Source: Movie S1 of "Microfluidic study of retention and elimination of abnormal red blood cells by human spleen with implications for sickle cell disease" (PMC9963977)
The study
The authors built an oxygen-controlled spleen-on-a-chip. One module (S-Chip) models the narrow slits between endothelial cells that red blood cells must cross in the spleen; another (M-Chip) models splenic macrophages. They compare red cells from healthy people (AA) and sickle cell patients (SS) at different oxygen levels.

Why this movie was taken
It is the healthy, normal-oxygen comparison for the S-Chip. Human AA red cells, diluted to 10% hematocrit in saline with 1% albumin, are perfused by gravity (about 3 kPa) through a channel with a curved row of 32 micro-gates, each 3 µm wide, 5 µm deep and 15 µm long. Single panel, greyscale transmitted-light view, with no fluorescent marker. Playback is sped up 4×; no clock or scale bar is visible in the frames supplied, and the real frame interval is not stated.

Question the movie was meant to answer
How do healthy red cells behave when they reach the slits under normal oxygen, and does the state of the slits change during perfusion?

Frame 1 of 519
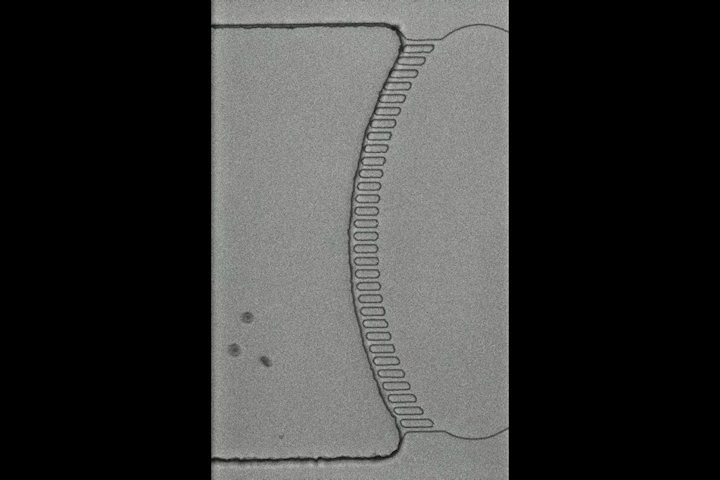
The chip stands in for the spleen's last mechanical test of a red cell. In the red pulp, blood leaves the cords by squeezing between endothelial cells into the venous sinuses, and cells that cannot deform are held back, where macrophages can remove them. Here the 32 gaps between the rounded pillars play the slits. They are rigid and, at 3 by 5 µm, roomier than real slits, which are typically about a micrometre or less wide, and no endothelium or macrophages take part, so this module isolates mechanical retention.

A healthy red cell is a disc about 8 µm across, so it must fold or elongate to enter. It can do so because it has excess membrane area, a flexible spectrin skeleton and fluid haemoglobin; in AA cells the haemoglobin does not polymerise even without oxygen. The test is whether oxygenated AA cells pass freely or accumulate, since each lodged cell would divert flow to neighbouring gates.

At this moment the filter is essentially unchallenged: every gate looks clear, and no cells are visible beyond the row. Three dark bodies of roughly red-cell size sit in the chamber on the near side, probably the first arrivals; one still frame cannot show whether they are moving.

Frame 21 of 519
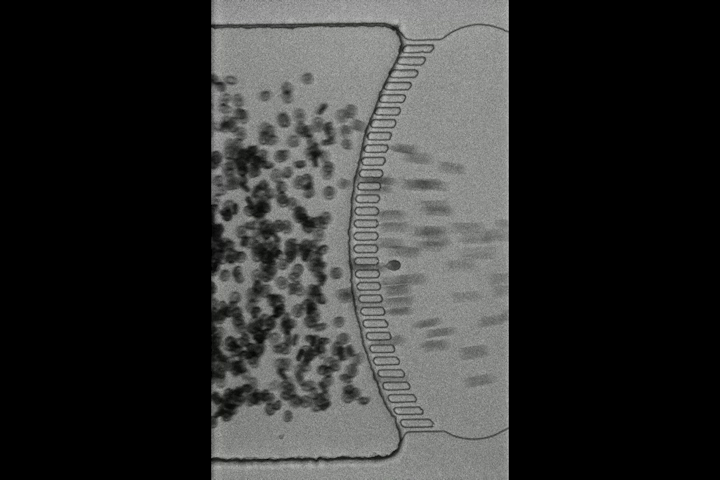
The red cells have begun crossing, and most pass almost without delay. The three first arrivals drifted toward the row, confirming they were carried by flow, the first streaks appeared beyond the gates by frame 9, and a dense stream followed. Beyond the central gates, cells appear as streaks because they move far during one exposure, while those upstream stay round and overlap. The upstream chamber is probably deeper, so the same flow speeds up as it funnels into the shallow filter. Cells are sparse rather than piled up just before the gates, so passage is keeping pace with delivery. The outermost gates see few cells, since the stream has not spread that far.

One cell is the exception. Near the middle of the row it emerged from its gate a few frames ago, and its sharp, rounded body now stands clear of the slit, most of a cell length beyond the mouth, with its rear drawn out toward the slit. It has advanced only about 5 µm since emerging while others raced past. Its body has passed but its rear seems held, perhaps by adhesion to the wall or by a strand of membrane. Whether it frees itself is not yet clear.

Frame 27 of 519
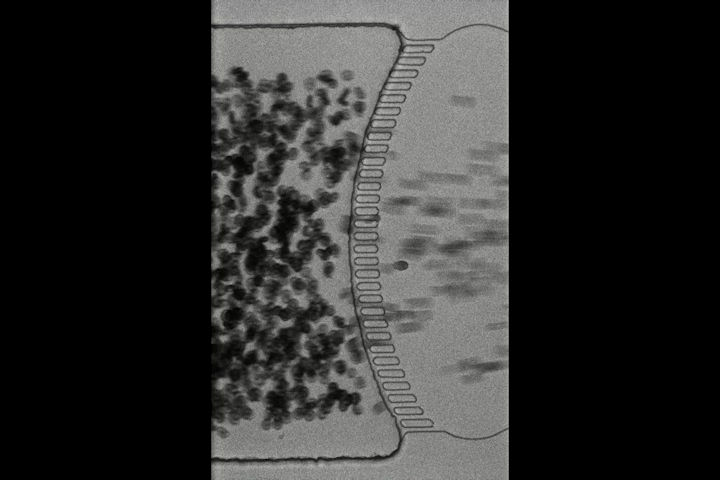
The healthy cells keep clearing the filter as the denser part of the suspension arrives. A dense cluster that was far upstream has now reached the gates above the middle. Gates darken as cells enter, but those occupied at the start of the interval are clear at its end, so individual cells deform and leave quickly. The zone just before the row stays comparatively sparse, so the crowding upstream reflects greater delivery rather than a backlog. A streak beyond the upper gates shows the stream widening, though the outermost gates remain little used.

The slow cell has moved on, so that its body is now more than a cell diameter past the slit exit and is not plugging the gate. It covered only about 4 to 5 µm in this interval and was slowing, while neighbours swept past; its rear is still slightly tapered. Drag along the downstream wall, or a thin membrane tether back to the slit, could explain this; the frames cannot tell which. Either would differ from retention by stiffness.

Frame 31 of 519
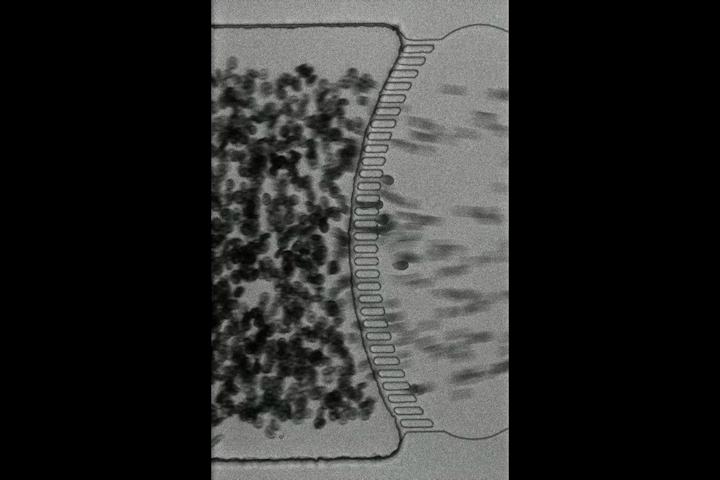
Most healthy cells still cross quickly, but a few now pause at the slits. Above the middle of the row, one cell has its rounded front out of a gate and has stayed there for most of this interval while neighbours streak past. A second bulges from a gate higher up, and a third is stretched along its slit with its front just emerging. The last two appeared only at the end, so they may simply be mid-transit. Slow crossing probably reflects normal variation: ageing red cells shed membrane and have less spare area for their volume. Wall adhesion could look the same.

Flow diverts easily around these cells. Streaks now leave more of the row, including gates near both ends, and they converge downstream as the curved row directs them. Although the crowd has advanced closer to the gates, it is not packed against them.

The earlier slow cell has come to rest: its front advanced by less than 1 µm here, after several micrometres in the previous interval. A tether or wall adhesion probably holds it downstream of the open gate.

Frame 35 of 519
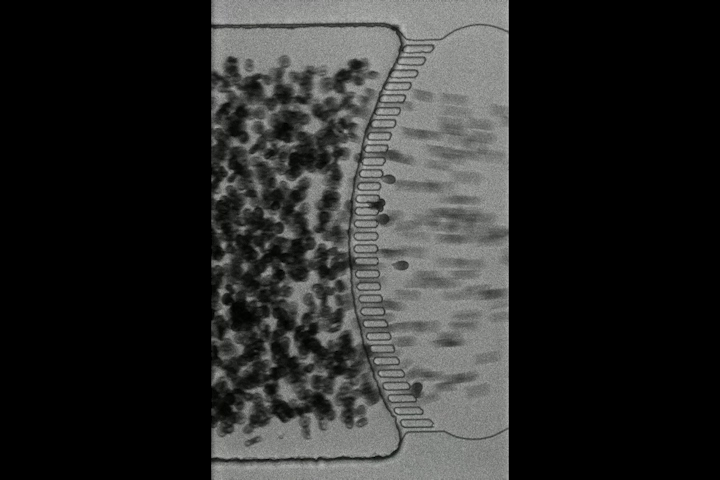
Two populations are now distinct: most healthy cells cross within a frame or so, while a few stay held at the slit exits. Both cells that might have been mid-transit last time are still there. The higher one has edged out into a teardrop, and the one stretched along its slit has drawn its rear forward and gathered into a dark, lobed body at the mouth, possibly two cells together. The cell between them and the central one has barely moved, and another has lodged near the far end of the row.

All have their fronts out and their rears toward the slit. A cell short of spare membrane would more likely stall at the entrance, so this weakens my earlier ageing explanation and favours rear adhesion or a membrane tether. The central cell's tail, tapering upstream, fits drag pulling on an anchored rear.

The filter still copes: streaks now leave most of the row, including gates beside held cells, and no packed layer has formed upstream.

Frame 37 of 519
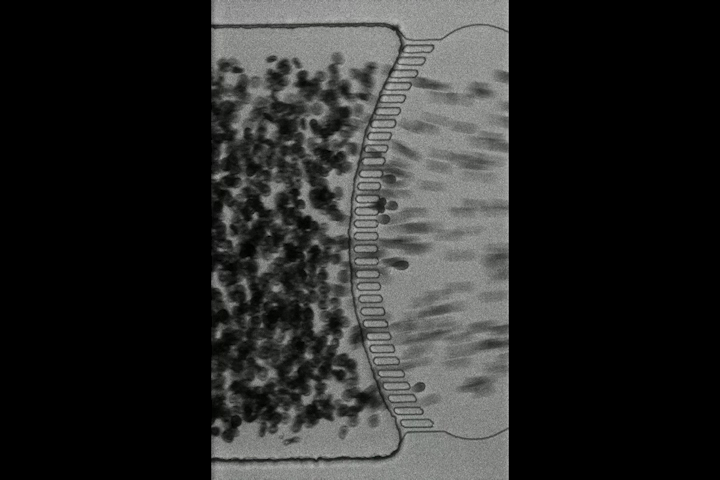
The healthy cells keep crossing, and even gates with cells held at their mouths still conduct. At the lobed body, another cell entered the slit from behind. The slit then cleared, and a separate rounded cell now sits about one cell length beyond the mouth. This supports my guess that the body contained more than one cell. The follower may have pushed one forward or slipped past and been caught itself; the frames cannot tell which.

A streak also runs from the central gate to the rear of the tethered-looking cell, so that gate is open although the cell ahead has barely moved. The held cell near the far end has edged out and rounded up, as an elastic red cell does once confinement eases. The other two are essentially unchanged.

Cells now leave gates closer to both ends, sharing the load without packing upstream.

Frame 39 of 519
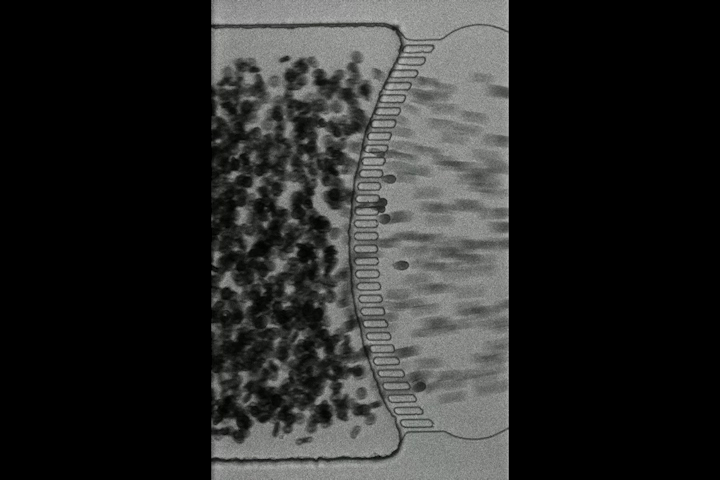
Retention at the slits is at least partly reversible: a healthy cell that had been held has now let go. The rounded cell one body length beyond the lobed pair is gone, with no intermediate position seen, so it probably detached abruptly and was swept off once drag exceeded whatever held it. No new hold-up replaced it downstream, but two dark lobes remain at that mouth and the slit behind them has darkened, so another cell is probably squeezing in.

The central cell stays put, with clear fluid between it and its gate. Its rear still narrows toward the slit, so a lasting anchor behind it is more likely than a passing cell's streak mimicking a tail. No strand bridges the gap visibly, so adhesion to the floor or ceiling remains possible alongside a tether too thin to resolve.

The other held cells barely change, while streaks appear just downstream of two of them. Most of the row still conducts, with no packed layer upstream, so these few cells cost the filter little.

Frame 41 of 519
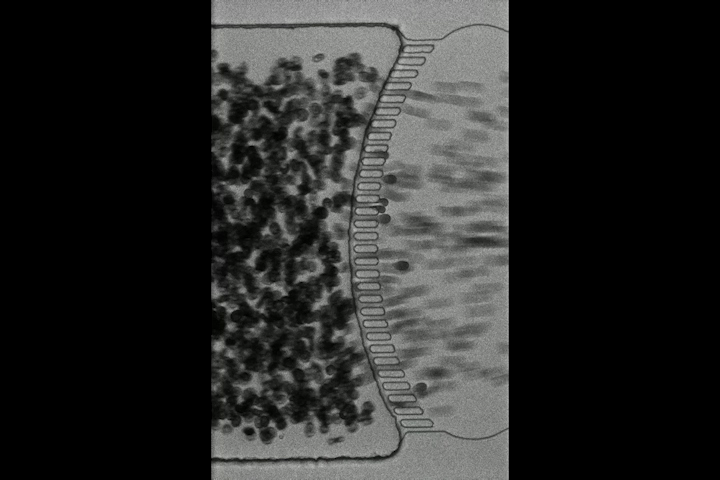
The slit behind the lobed pair has cleared again, showing that healthy cells can still squeeze through a gate with others held at its mouth. The slit stayed dark for part of this interval, then brightened, while the two lobes remained and now stand apart with a pale gap between them. They are therefore probably two cells, each stuck near one side of the exit and leaving a path between them. That fits adhesion to the pillar ends better than a stiff plug, although the departing cell's exit was not resolved.

A few gates higher, a cell that was only a faint darkening near the slit exit has stayed there and become more distinct, so it may be the next hold-up. The other held cells have shifted by a small fraction of a cell length at most.

Upstream, the crowd has moved closer to the row but is still rearranging rather than packing, and streaks continue from most gates. Delivery is rising, and the filter is still keeping pace.

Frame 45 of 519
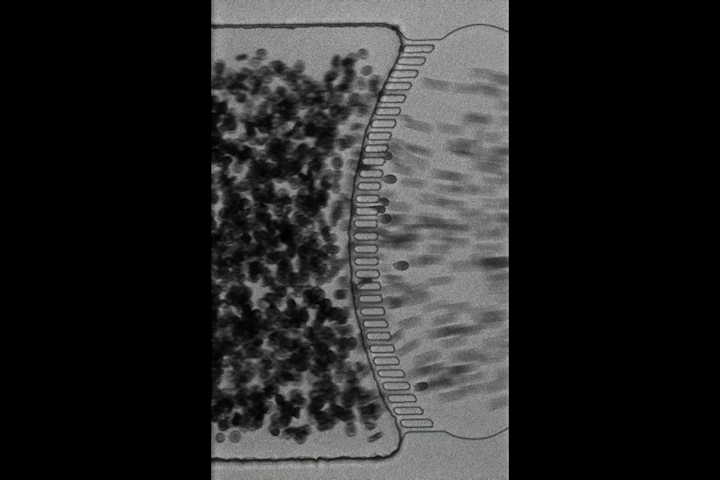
The tally of held cells has risen by one, while the rest of the healthy stream keeps crossing. The suspected hold-up above the lobed pair is now confirmed: its front has emerged and rounded at the slit exit, and it has stayed there. It advanced slowly rather than being trapped at the entrance, like the others, so the exit remains the usual holding point.

Near the middle, another cell came up against the rear of the central held cell and then was gone, leaving that cell essentially in place. Its attachment therefore withstands brief crowding and probably contact. The held cell near the far end has elongated along the flow with its base fixed, probably pulled by drag and still deformable.

Two other slits, one above the lobed pair and one below the central cell, are dark near their entrances only at the end, so these cells may simply be mid-transit. Upstream, cells remain looser just before the gates, which argues against a growing backlog.

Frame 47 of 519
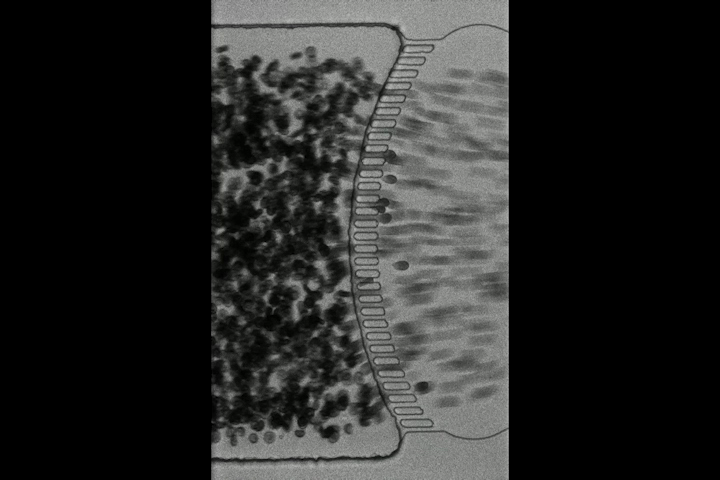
The healthy cells are meeting a heavier load without adding an obvious plug, although one is now slow inside a slit. Of the two cells near slit entrances last time, the one above the lobed pair has gone, so it was in normal transit. The one below the central held cell remains within its slit, only slightly farther in. This is the first clear delay before emergence, so the exit is not the only holding point. Limited spare membrane or an awkward fold could slow it, but so could friction or adhesion to the slit walls.

The established held cells stay essentially in place, including the central one. Those near the two ends look darker or broader, perhaps because followers overlap them.

Upstream, the crowd has closed much of the sparse margin, especially toward the upper gates. More streaks emerge beyond that part of the row, so delivery and throughput are probably rising together. The narrower margin alone does not show a backlog.

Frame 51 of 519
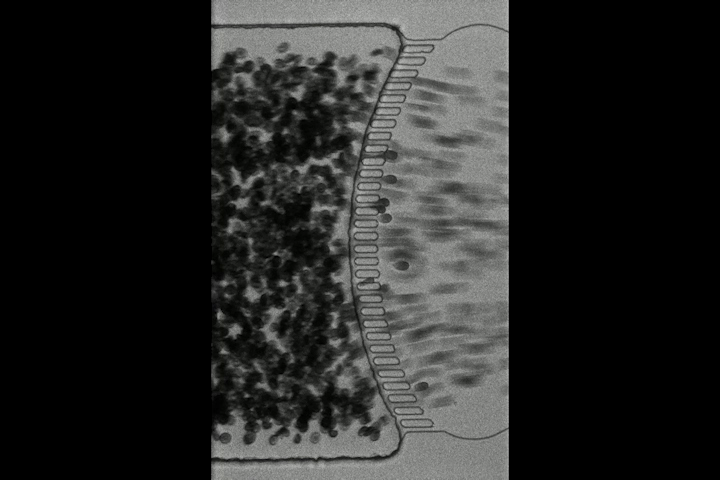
The healthy cells keep crossing without a growing plug, and the most telling one is still stuck inside its slit. That cell, below the central held cell, has stayed in the slit throughout this interval and crept toward the exit by only a small fraction of its length, while its neighbours crossed within about a frame. Drive pressure therefore moves it barely, if at all; friction, an awkward fold or limited spare membrane remain possible causes. A dark body at the next exit below appears only at the end, so it may be in transit.

The cell near the lower end is slim and oval again, supporting the idea that followers had made it look broader. The other established held cells, including the central one, are essentially fixed, consistent with stable attachment under drag.

Upstream, loose cells have reached both corners, and the narrow cell-poor lane has shifted and extended toward the gates. The crowd is thus still flowing rather than jammed, with streaks continuing beyond most of the row.

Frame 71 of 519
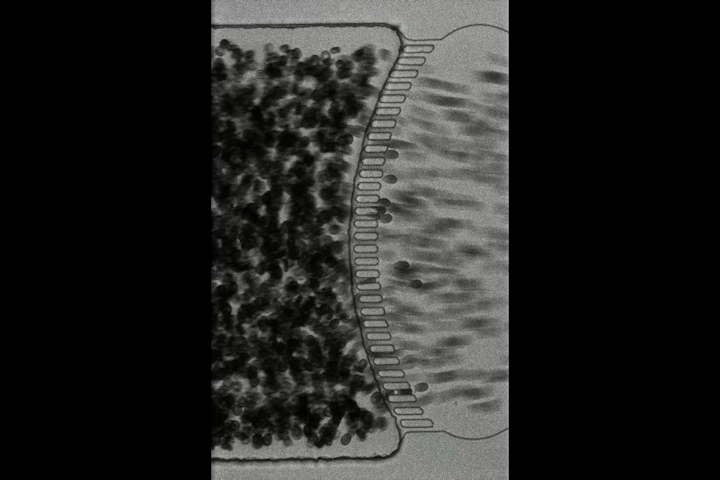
The healthy suspension is still crossing, but one more cell has joined the held ones, and its path is informative. The body last seen at the exit just below the slit-stalled cell was not in ordinary transit. It first became a teardrop whose rear tapered to a point on the pillar's end, then moved out about 20 µm over many frames, slowing to a crawl well beyond the pillars. Direct contact with the pillar cannot hold it there. A membrane tether drawn from that attachment and lengthening under drag until its tension balances the flow would explain both the point and the slowing. No strand is visible once the cell is far out, so sliding adhesion to the floor or ceiling remains possible.

The slit-stalled cell has barely moved, but other cells slipped out past it early on. It lies along one wall, so adhesion or friction there fits better than a complete plug. The older held cells, including the central one, keep their places, so steady drive has freed neither group. A slit near the lower end has darkened behind its held cell only now, too late to call a hold-up. Streaks still leave most of the row, and looser space persists before the gates, so throughput is not visibly compromised.

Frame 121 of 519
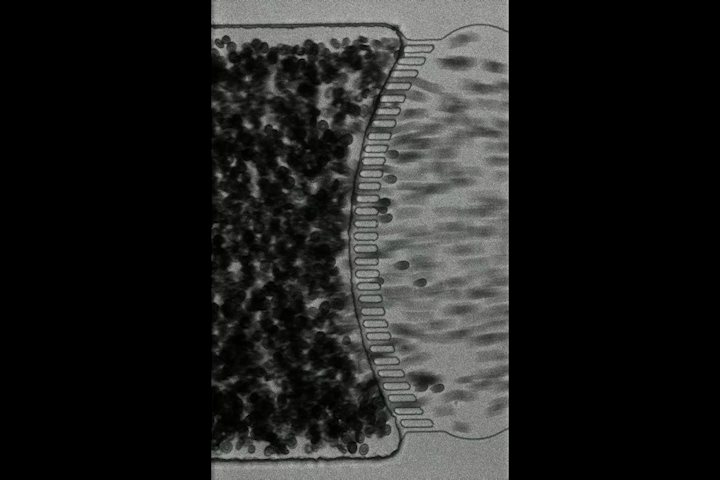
The healthy cells are slowly working through some obstructed slits, but other slits have begun to exclude cells. The long-stalled cell below the central held cell crept on continuously, by about 4 µm, and its small dark front now sits at the exit while a thin tail still lies along the slit wall. Steady pressure thus moves it very slowly, as wall adhesion or friction would allow.

Near the lower end, the body darkening the slit emerged early and became a second held cell. One of this pair then edged slowly downstream; whether it is the follower or the original, pushed ahead, is unclear. Since about frame 91 the slit behind them has stayed pale, with no cells passing although its neighbours carry many. A small dark body touched its mouth, so an obstruction at the entrance is likely. At the opposite end, a cell lodged at the mouth of the outermost upper gates just as the interval closed.

The most displaced cell, below the centre, moved about 3 µm early and then almost stopped. That plateau fits a stretched tether reaching force balance, though wall adhesion remains possible. The other held cells keep their places. Streaks have also appeared beyond the outermost gates, so although the upstream crowd is denser, spare gates share the load and flow continues.

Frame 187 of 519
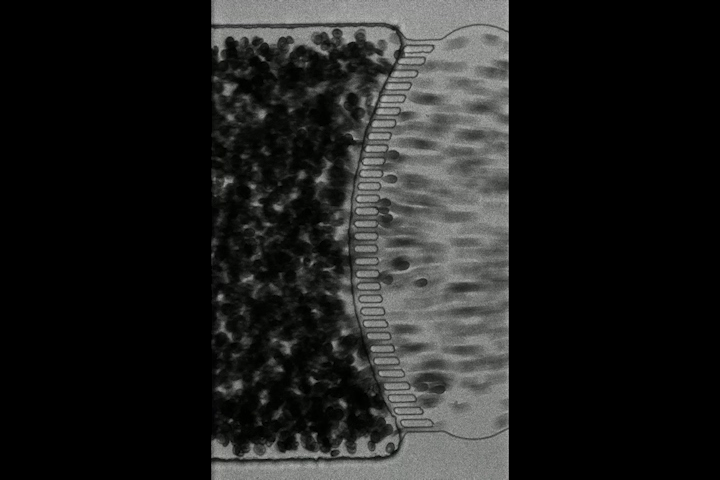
Healthy red-cell transit has settled into a near steady state: the filter keeps passing a dense suspension, and I see no lasting new hold-up downstream. Streaks leave nearly the whole row, while a cell just beyond an upper gate was soon gone. Most held cells stay in place, and the far-displaced cell below the centre has essentially stopped, consistent with drag balanced by tether tension or adhesion. With so many cells passing, this plateau suggests that only a rare subset sticks, or that few adhesive sites remain.

The formerly slit-stalled cell pushed out a larger rounded front early on, then stayed at the exit. The lower pair almost stopped separating; its broader outline now, like the central cell's, probably includes passing cells.

Retention is not confined to exits. A cell stayed wedged at the mouth of an outermost upper gate, its tip just inside, and that slit remained pale throughout, as did the slit behind the lower pair: two of 32 slits are passing no visible cells. The slit behind the lobed pair also went pale between about frames 155 and 170, then carried cells again, so such closures can reverse. Upstream of the gates above the centre, one round cell stays fixed while the crowd streams past it, which suggests that the chamber surface itself is somewhat sticky.

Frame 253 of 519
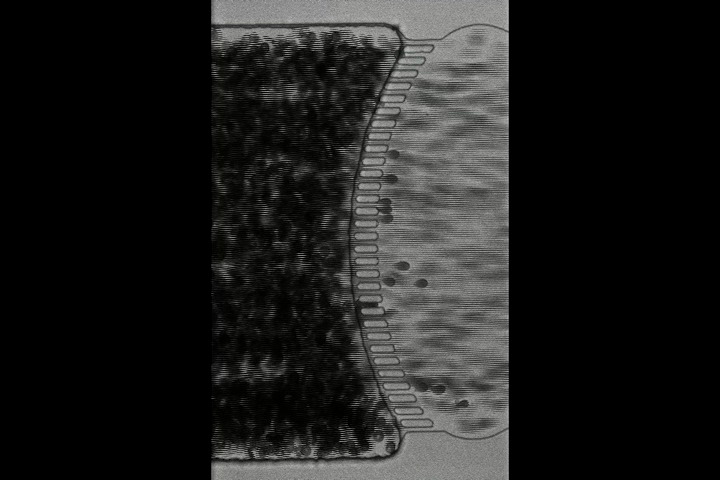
The plateau is broken by a burst of hold-ups, several of them brief. Near the lower end, one slit passed no cells between about frames 211 and 224, and another, a few gates higher, between about 227 and 251; both then carried cells again.

The largest event came at about frame 241, when a dark cluster reached two neighbouring gates just below the trio of held cells and wedged into both. The lower gate cleared in about ten frames. In the upper one the body crept inward and by the end fills most of the slit. It absorbs about two to three times as much light as a single held cell, so it is probably several red cells in file or clumped, rather than one stiff cell; such a group must deform and rearrange to enter. Streaks from neighbouring gates curve inward beyond this slit, as expected if its own outflow has dropped.

A small body at an upper gate's entrance has excluded cells since about frame 240, adding to the two slits already closed. The established held cells persist, and both the central cell and the lower pair are slim again. A sharp, tailed cell near the lower end appears only now. Its tail points back at a tiny ring-like particle already stuck there, so cells can also be caught on the surface well beyond the slits. Streaks still leave most gates, so the row absorbs these losses.

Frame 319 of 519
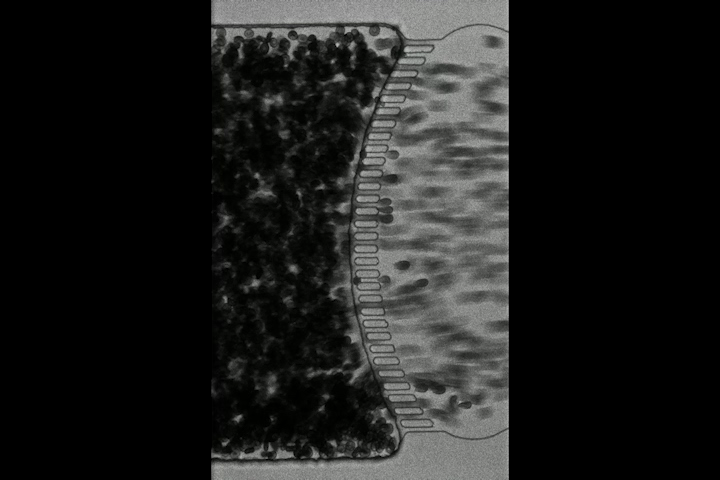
The clump that filled its slit did clear: it crept a few micrometres toward the exit, then slipped out within a couple of frames near frame 269, and streaks again ran beyond that slit. Its delay was long but reversible, as expected for cells that must rearrange before they fit.

Longer-lasting resistance now gathers at entrances. Compact dark bodies about 5 µm across lodged at two mouths: behind the exit-held cell in the trio near frame 266, and behind the uppermost exit-held cell near frame 309. Each slit then turned pale and passed no more cells. Their roundness and failure to enter suggest little spare membrane, as in a spherocyte-like cell, or a white cell; this unlabelled view cannot decide.

The exit-held cells responded at once. The one in the trio drew back about 2.5 µm, mostly within some 25 frames, and the upper one by nearly 1 µm. The timing indicates that flow had been stretching them against an elastic attachment, which recoiled when the drag fell; it argues against simple jamming.

A small body still blocks an upper gate, so by the end about five of 32 slits pass no cells and another, near the middle, is briefly closed. The other established cells hold, including the tailed one near the lower end. Streaks still leave most gates, so spare slits keep throughput going.

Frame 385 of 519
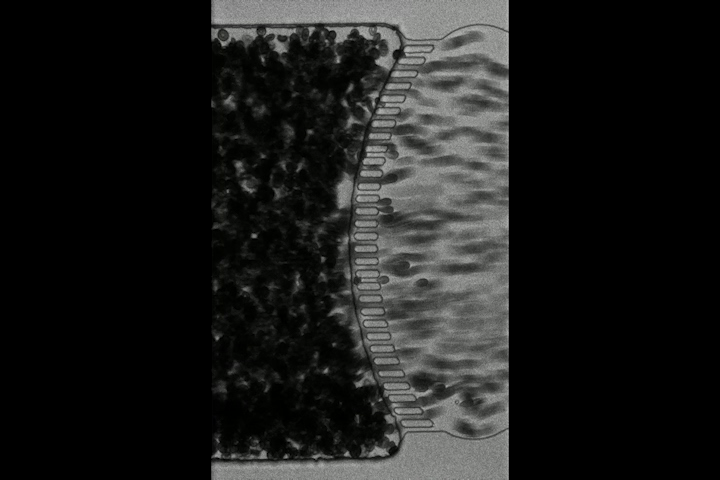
The healthy cells have returned to a plateau: an established set stays held while the dense stream keeps crossing. The entrance bodies in the trio and behind the uppermost exit-held cell have neither entered nor left, and both slits stay pale. The exit-held cell in the trio retreated by less than 1 µm more, so its elastic recoil is nearly complete and a new force balance has been reached. The small body at an upper gate also persists, and its slit carries no cells. It looks too small for a whole red cell, so it may be a fragment or debris.

Closures can still reverse. The slit near the middle that was shut at the start carried cells again from about frame 326. One gate below the outermost upper closure passed none between about frames 342 and 381, then reopened. Five slits therefore remain free of cells at the end, no more than at the start.

Late on, a cell-poor pocket opened just before the gates above the middle, arguing against a jam there. Probably local supply thinned as the gates kept drawing suspension through.

The other held cells persist, though passing cells blur the tailed cell near the lower end, leaving its state unclear. Streaks leave most gates, so this partial retention still costs little throughput.

